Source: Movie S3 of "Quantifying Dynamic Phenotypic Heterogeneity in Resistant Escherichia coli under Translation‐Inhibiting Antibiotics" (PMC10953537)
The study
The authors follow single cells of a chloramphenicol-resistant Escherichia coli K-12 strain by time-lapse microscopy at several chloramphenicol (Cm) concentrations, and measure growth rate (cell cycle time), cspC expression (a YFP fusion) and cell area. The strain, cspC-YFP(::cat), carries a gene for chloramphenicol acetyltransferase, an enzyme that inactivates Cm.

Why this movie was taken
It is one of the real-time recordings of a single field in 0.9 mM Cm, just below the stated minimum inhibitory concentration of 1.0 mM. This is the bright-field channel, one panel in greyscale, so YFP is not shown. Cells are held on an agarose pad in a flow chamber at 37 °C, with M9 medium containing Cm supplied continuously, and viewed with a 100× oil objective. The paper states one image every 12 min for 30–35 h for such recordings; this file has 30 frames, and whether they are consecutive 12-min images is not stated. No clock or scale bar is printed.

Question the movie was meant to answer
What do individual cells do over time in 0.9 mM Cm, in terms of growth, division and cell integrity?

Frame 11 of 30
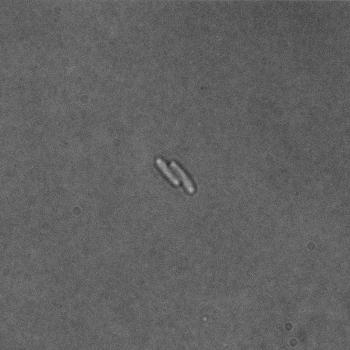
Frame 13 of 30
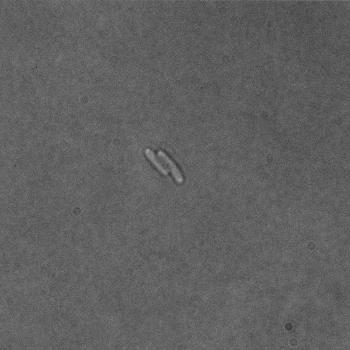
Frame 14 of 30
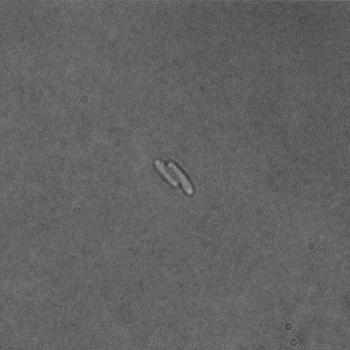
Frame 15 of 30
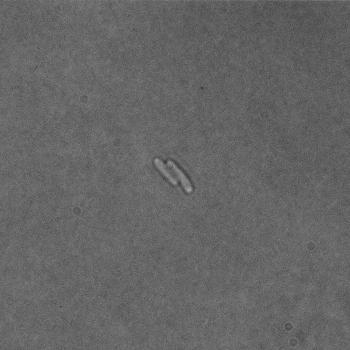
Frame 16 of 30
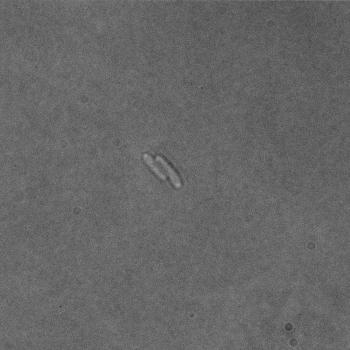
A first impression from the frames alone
Sisters stop within about two frames of each other and stay arrested and intact to the end. Seen in frames: both cells elongate after birth, then stop at about frames 10-11 (straighter cell) and 12 (curved cell). Neither grows, divides or lyses through frame 30. Established: CAT must be translated to inactivate Cm, so growth and arrest can be alternative self-sustaining states. Inference: near-synchronous arrest one generation after a shared cytoplasm suggests an inherited state (CAT per cell, ribosomes, acetyl-CoA) or a shared local change. Independent threshold crossing would be expected to scatter more, but one pair cannot test this.

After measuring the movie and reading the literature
Two sister bacteria stop growing nearly together
In one pair of sister bacteria under a near-inhibitory antibiotic dose, both grew at the same rate and stopped within about one and a half frames of each other, and their summed fluorescent protein had largely stopped increasing some frames earlier, which fits, but does not prove, a shared inherited cause.

What cannot be tested comes first. Whether sisters stop together more often than unrelated cells needs many pairs; the files examined hold one arrested pair. CAT, local drug and viability were not measured.

In that pair, a chloramphenicol-resistant E. coli cell in 0.9 mM chloramphenicol grows, divides by frame 6, and both daughters stop. A curved-capsule fit that tolerates focus change gives equal elongation (2.63 px per frame) and stops at frames 10.1 and 11.5, at different lengths (26 and 32 px). Neither lengthens, divides or bursts afterwards; a 5% stretch would have been seen. The first reader's observation is right, but 'intact' means outline only, since contrast fades.

A chamber-wide stop is excluded. Movie S1 flickers frame by frame with this movie (r=0.988, lag 0 only), so it is almost certainly a parallel position of the same run, and it kept dividing. It did slow gradually after frame 12, which counts towards a mild common stress. Its outermost sister pair looks matched by eye but goes on growing slowly, so it does not repeat the arrest.

The YFP movie of the same field adds a lead. Summed over the pair, fluorescence rises to about frame 6.5 (CI 5.2-8.0), then levels off while area grows 57%. In S2 it keeps rising. So net reporter production seems to fall off before growth stops, as a common state set around division would predict. Against this: a slight rise persists to frame 12 (0.42 +/- 0.21 in the narrowest mask), mostly in the straight sister; the sisters were born unequal in YFP (84 v 111); early frames are defocused, and the file is display-scaled with clipped background.

Inheritance is my leading reading at about 45%. The sisters touch, so a shared local cause (25%) cannot be separated. Chance (25%) remains: with the paper's switching rate and about 1 h per frame (inferred), 9-14% of independent pairs would stop this close, and the movie was chosen to show dormancy. Naming CAT is inference.

The paper calls these cells non-growing for about 30 h, omitting early growth and division; Figs 1-4, S2 and S8 do not show sister timing. Figs 5-7 were not opened; their captions describe modelling. The nearest work opened, PMC6122811, already shows growth arrest clustering among relatives in high lactose; PMC3527273 shows lineage memory under streptomycin but also diverging sisters. What is left as new is one Cm/CAT pair with its timing and the reporter levelling off first.

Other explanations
1) Shared local environment (pad contact, local Cm or nutrient), about 25%. Cannot be separated from inheritance, as the sisters touch. For it: S1 also slows after frame 12 (0.117, 0.086, 0.072, 0.032 per frame; the last is partly focus and crowding), so a mild run-wide slowing may push a marginal pair over. Against it: early growth matches S1's founder (mother about doubles over f1-5). 2) Independent switching with chance coincidence, about 25%. The paper's short-to-long probability (0.0120 per 12 min) gives a mean wait of 16.6 h; if a frame is about 1 h (inferred), a gap of 1.5 h or less occurs in 9% of pairs, or 14% if both must stop within 24 h. The movie is also a chosen example of dormancy, so these are lower bounds. 3) Chamber-wide stop: rejected by S1. 4) Focus, drift or fitting artefact: rejected for the arrest (stretch control; plateau persists across focus changes; different final lengths). 5) Photodamage or death, about 5%: S1/S2 seems to have had the same schedule and grew, but loss of contrast after arrest leaves viability of this pair open. 6) Bleaching or display scaling as cause of the YFP plateau: bleaching is weak, since summed YFP holds for 24 frames and S2 rises; non-linear scaling cannot be excluded without raw data.

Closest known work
Nearest: PMC6122811 (opened): E. coli near a growth-arrest threshold (high lactose) and simulations; in a lineage of 63 cells, 16 arrested, arrested cells were significantly closer relatives. Same: relatives arrest together near a threshold. Differs: lactose toxicity, not Cm with CAT; passages read give no reporter plateau before arrest. PMC3527273 (passages): E. coli in sub-inhibitory streptomycin; stress states last up to three generations in lineages, but sisters also diverge, which counts against assuming that sisters match. PMC9093743 (passages): tetracycline-resistant colonies with arrest set by nutrient gradients; supports the environmental rival. PMC4059556 (Deris 2013): not openable, content not checked; the source cites it (ref 6) for the Cm-CAT dormant state. PMC10953537 (source, opened). Left as new: one pair with a Cm/CAT strain, its stop times, and reporter levelling off before growth stops.

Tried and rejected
Whole-footprint area: follows focus and brightness, drifting 1253 to 1027 after arrest, so replaced by the capsule fit. Chamber-wide arrest: rejected by S1. Absolute YFP comparison of S4 with S2: rejected, scaling differs. S3/S4 frame offsets 1-3: rejected (r near zero or negative; offset 0 gives 0.99). Sham masks in S4 background: 0.2-0.45 against 20-36 for cells. Shortening of the straight cell at frame 30: not accepted, poor fit. My earlier wording, that YFP is flat in each sister separately from birth and stops four frames ahead, is withdrawn: no per-sister slope was fitted, the straight sister drifts up, and the hinge CI reaches frame 8. My claim that S1's outer pair repeats the finding is also withdrawn: it is slow, not arrested, and judged by eye.

